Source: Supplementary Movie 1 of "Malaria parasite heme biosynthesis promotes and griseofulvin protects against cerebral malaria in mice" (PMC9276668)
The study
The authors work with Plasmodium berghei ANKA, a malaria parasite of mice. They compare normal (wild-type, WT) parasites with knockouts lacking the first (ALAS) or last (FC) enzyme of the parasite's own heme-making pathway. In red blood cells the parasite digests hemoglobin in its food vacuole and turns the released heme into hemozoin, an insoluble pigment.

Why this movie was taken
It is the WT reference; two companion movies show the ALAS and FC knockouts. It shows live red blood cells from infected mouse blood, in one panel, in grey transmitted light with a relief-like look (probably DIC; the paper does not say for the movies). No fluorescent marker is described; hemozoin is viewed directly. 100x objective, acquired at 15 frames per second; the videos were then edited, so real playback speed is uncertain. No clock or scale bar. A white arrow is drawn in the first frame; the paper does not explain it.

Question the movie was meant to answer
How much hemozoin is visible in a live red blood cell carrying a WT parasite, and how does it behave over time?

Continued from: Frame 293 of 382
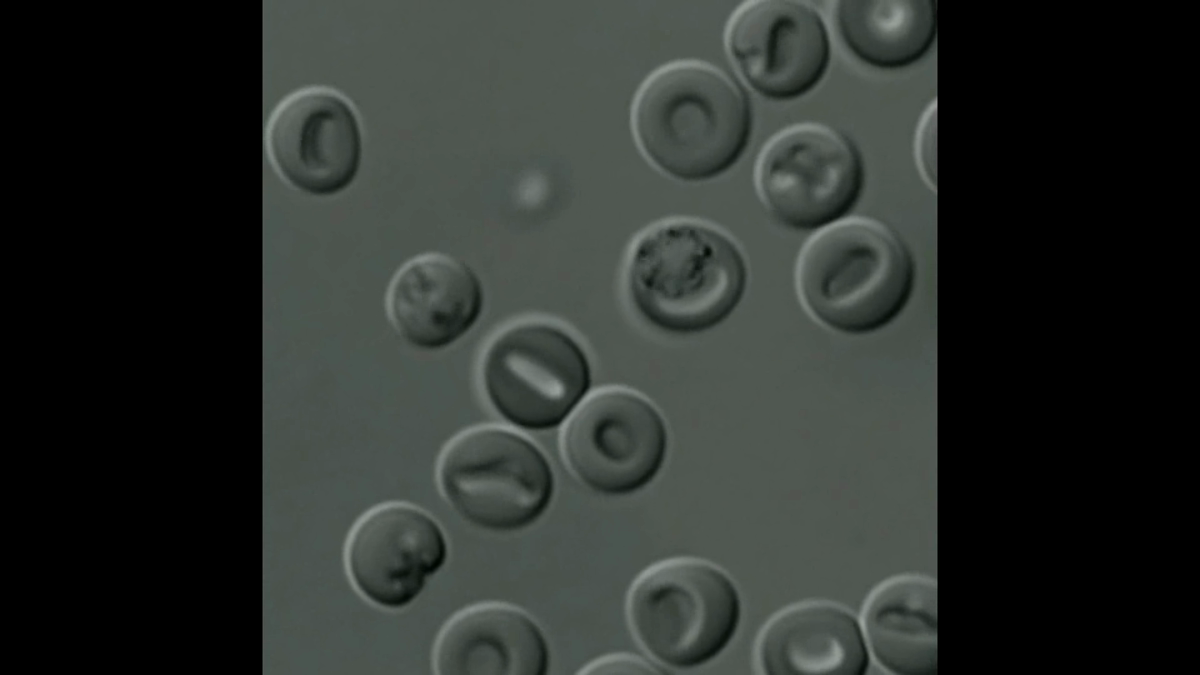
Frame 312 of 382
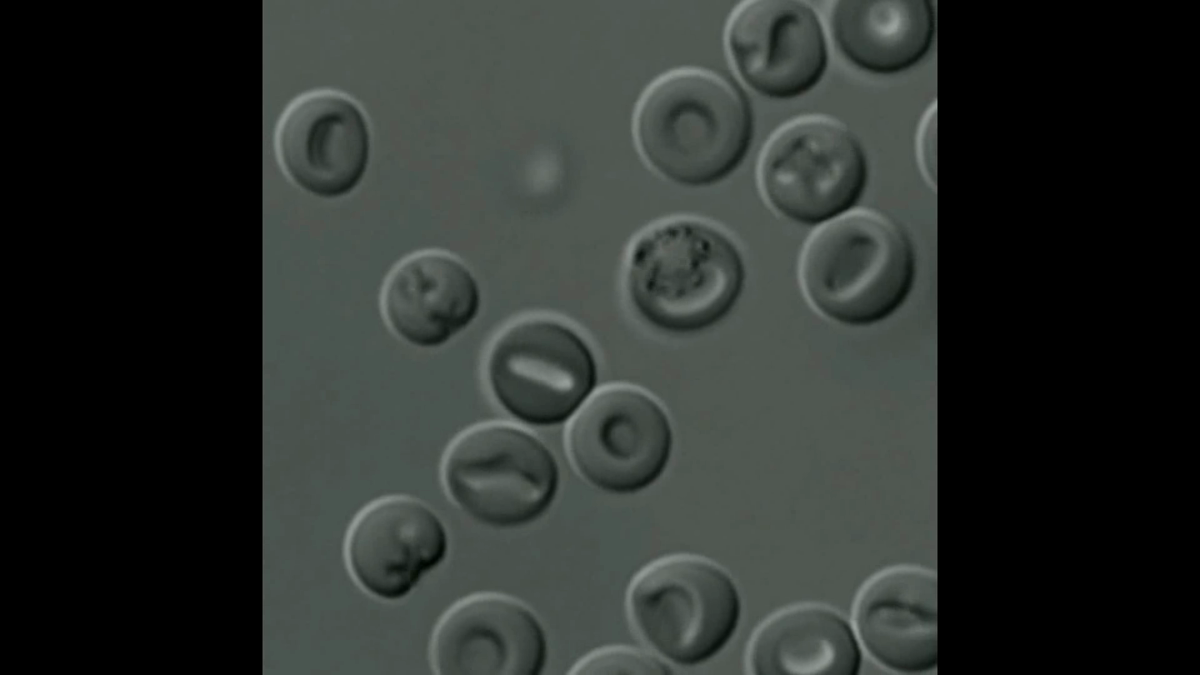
The parasite keeps its hemozoin in the same marginal ring, with only small local regrouping. The crowded pigment low on its outer edge thins into finer specks, while a compact dark clump stands out higher on that edge and distinct grains persist along the top and beside the host's dimple. No grain can be followed across the textured interior. Dimple and pigment ring swing back together by a few degrees, so the host is rocking rather than spinning steadily. Confined jostling still fits. Over about 0.8 seconds the pigment load looks unchanged.

In the cluster, the slit-centred cell reverses and turns back by about 13 degrees toward its earlier orientation, slowly at first and faster late, yet the lower right cell stays pressed against it without being carried around. Their membranes are therefore probably slipping past each other, which argues against firm adhesion.

The small spotted neighbour regains its notch late, another reversible cycle of rocking or flexing. The folded-centre cell's narrow cleft opens into a broader notch of about the same depth and its rim is less scalloped, again fitting a flexible fold seen in profile.

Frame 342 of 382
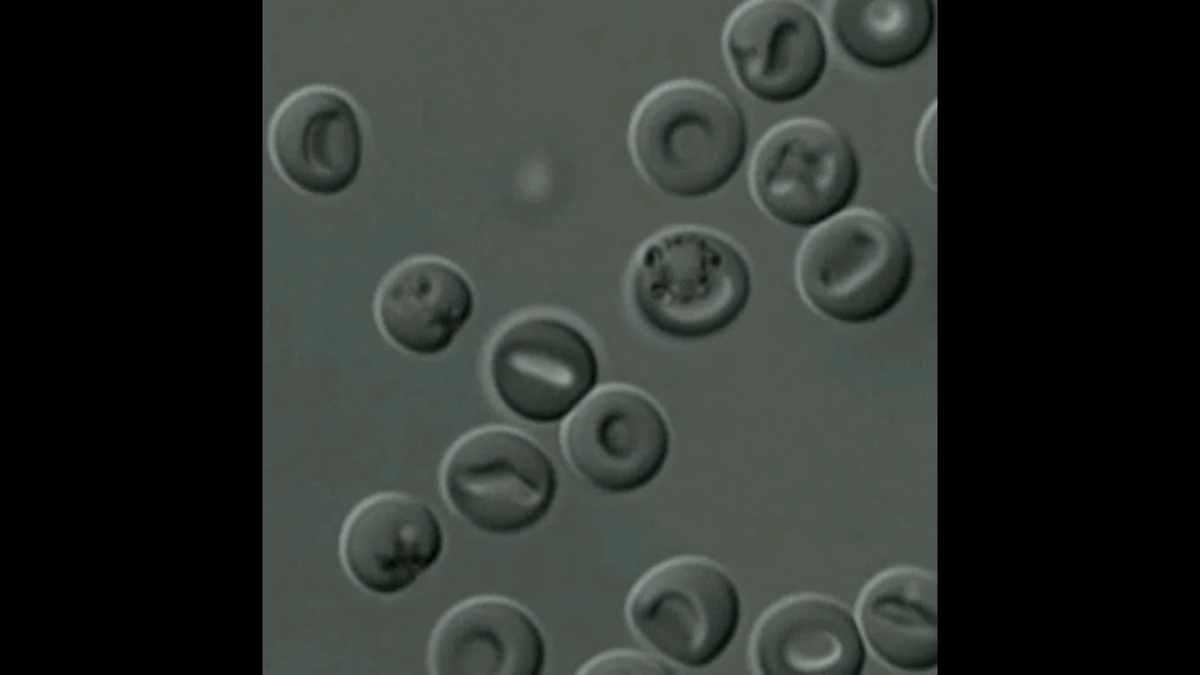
The parasite still keeps its hemozoin around its margin, with the grains regrouping locally. Grains remain dense at the upper outer edge and beside the host's dimple, while the specks low on the outer edge gather into a small loop around a paler spot, visible by about two thirds of the way through. That loop could be crystals lining a small digestive vesicle, which would suit the confinement idea, but no membrane is resolved, and slight defocus or the coarser image midway could draw similar rings. The interior stays textured and no grain can be followed across it. Dimple and pigment ring swing forward again by about 3 to 7 degrees. Pigment load shows no clear change over about 1.2 seconds.

The red cell touching the oval-dimpled neighbour reshapes its cross-like centre, mostly late, into narrower ridges. It has no dense dark grains, so a flexing, folded membrane is likely, though a young parasite with little pigment cannot be excluded. The small spotted neighbour loses its notch by the middle of the interval and then shows a slight dent again, another reversible cycle. The slit-centred cell has almost stopped turning, as passive drift would allow.

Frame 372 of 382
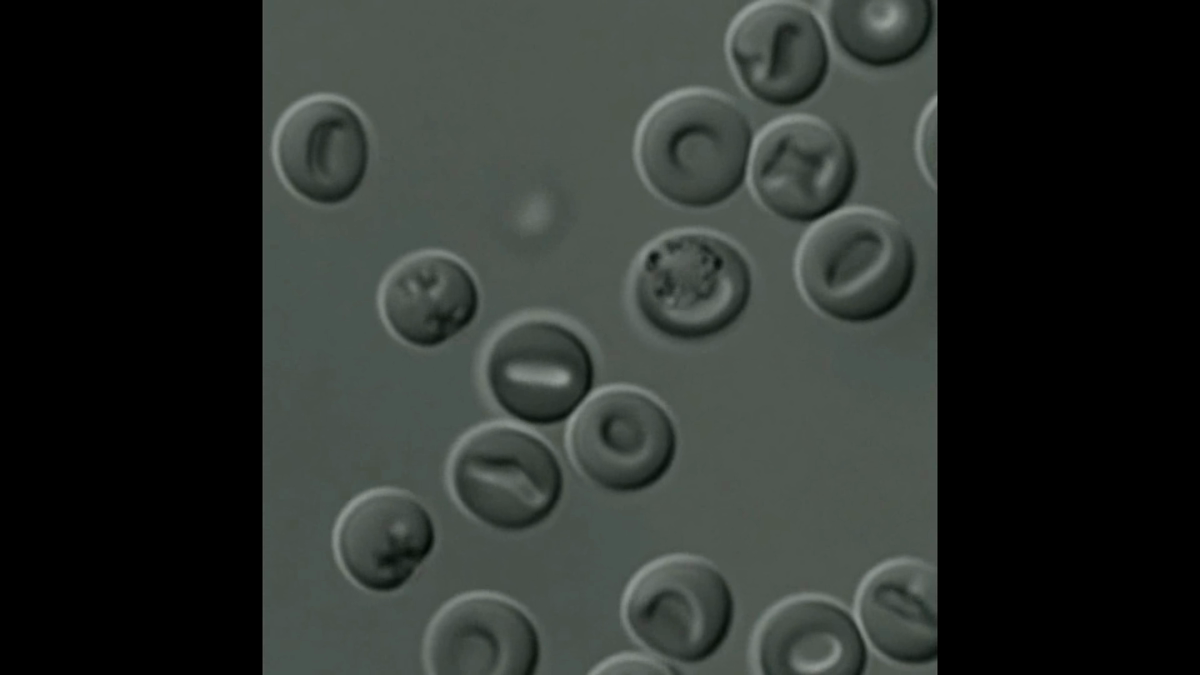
The parasite keeps its hemozoin around its margin, but the small loop low on its outer edge does not hold its form: within about 0.4 seconds it breaks into separate specks. The specks stay crowded at the same site and draw together again later in the interval, so the site persists although the loop does not. A vesicle with freely moving crystals could behave this way, but a chance grouping or slight defocus is as likely an explanation of the loop itself. A dark clump persists high on the outer edge, with another on the opposite side near the dimple's upper end. The dimple and ring rock a few degrees forward and back together. Confined jostling still fits, with no clear change in grain number over about 1.2 seconds.

The slit-centred cell resumes turning, by about 10 degrees and mostly late, so its near stop was only a pause, as passive drift allows. The cluster's folded lower cell moves up against it while the lower right cell eases slightly away, again suggesting loose contacts. The round-dimpled cell above the parasite's host drifts into the cross-centred cell, and their border flattens, probably as soft membranes meet. The small spotted cell's notch deepens and then becomes shallower again as its marks regroup, fitting further rocking or flexing.

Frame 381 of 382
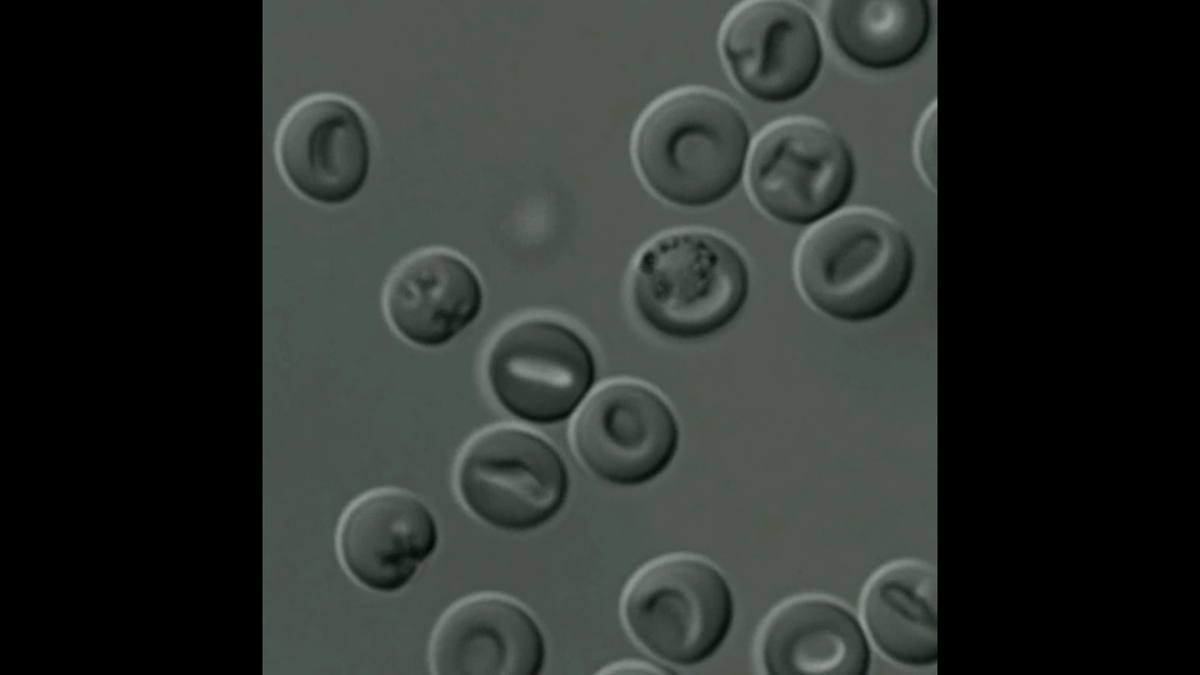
The parasite ends the movie with its hemozoin still in a marginal ring, and its grains are still regrouping. The dense clump high on its outer edge holds together at first, then late in the interval gives way to several smaller grains that join a beaded arc along the top toward the host's dimple. A clump that loosens within about 0.4 seconds is more likely a temporary grouping than fused pigment, though turning crystals or slight defocus could look similar.

Across the whole movie, about 15 seconds at 15 new images per second, this WT parasite keeps some 12 to 15 distinguishable grains that jostle without visibly gathering or dispersing. Relative to the host they shift by only about 3% of the cell's diameter in one second and hardly more in three, so their motion is confined rather than free. The main clump sites persist throughout and turn with the host's dimple, by roughly 15 to 20 degrees in all. Small vesicles, tight packing and stiff cytoplasm remain unresolved as causes, and one parasite cannot show how typical this load is.

The slit-centred cell turns back slightly, reversing its last movement, while the lower right cell stays beside it, again fitting loose contact.

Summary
The WT parasite occupies roughly half of its red cell and has already packed much of the heme from digested hemoglobin away as hemozoin. In malaria parasites generally, food-vacuole proteases digest hemoglobin and the freed heme crystallises into this inert pigment; neither step is seen here. Only three of every five frames are new images, so at 15 new images per second the movie lasts about 15 s. In frame 1 a dozen or more dark granules lie mainly around the parasite's margin. They stand out as a broken ring by frame 90 (about 3.6 s), crowd into a band beside the host's dimple by frame 203 (8 s), and form an open ring again at frame 251 (10 s). Grains jostle and regroup throughout: a small loop seen at frame 342 (13.6 s) soon breaks up, and a clump loosens just before frame 381 (15.2 s). The main clump sites nevertheless persist, and the pigment ring turns and rocks together with the host's crescent-shaped dimple, by roughly 15 to 20 degrees overall. Neighbouring red cells drift, turn and flex, and none shows comparable granules.

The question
The movie answers the question partly. It shows clearly that one live red cell with a WT parasite can carry abundant hemozoin, about 12 to 15 distinguishable grains at any moment without any label (frames 1, 90, 251 and 381). It also shows the behaviour: relative to the host, grains shift by about 3% of the cell's diameter in one second and hardly more in three, stay mostly marginal, and neither gather into one mass nor disperse (frames 90, 203, 251, 342, 381). Their number shows no clear change, but 15 seconds is too short to show crystal growth. Overlapping grains and focus prevent an exact count. One parasite of uncertain stage cannot establish a typical load. In the companion movies the single ALAS-knockout parasite has smaller, fainter grains and the single FC-knockout parasite almost no dense ones, but with one arrowed cell each, and different image brightness in the ALAS movie, this is only suggestive.

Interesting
1. The hemozoin keeps a marginal layout while its grains regroup, with motion that levels off within seconds. In P. berghei, food vacuoles are known to give rise to small digestive vesicles that fuse only at the end of blood-stage development, whereas P. falciparum crystals twirl in one large vacuole (PMC7368307). Small vesicles holding crystals around the nucleus or central cytoplasm would therefore fit. I am confident of the layout and confinement, less so of the cause; tight packing or stiff cytoplasm could also confine grains. Particle tracking with a vacuole-membrane marker and a DNA dye, followed by electron tomography, would test this.

2. The small spotted cell repeatedly loses and regains its notch (flattened near frames 45, 123, 293 and 330; present at 90, 251 and 312). The notch also moves about 30 degrees round the rim, mainly between frames 110 and 145. Turning with rocking or membrane flexing is likely. Its faint marks may be surface folds, but a reticulocyte with vesicles or a young parasite remains possible. DNA and reticulocyte RNA staining with three-dimensional imaging would separate these.

3. The pigment ring and the host's dimple turn as one, including their small reversals (back by frame 155, forward by 277, back by 312). The parasite therefore seems mechanically held within its host cell rather than free to rotate in it. The cause could be a tight fit against the host membrane or skeleton; a tilt of the whole cell could also produce part of the shared turn. Confidence is moderate, from one cell. Gently turning infected cells by flow while tracking parasite and membrane markers would test it.

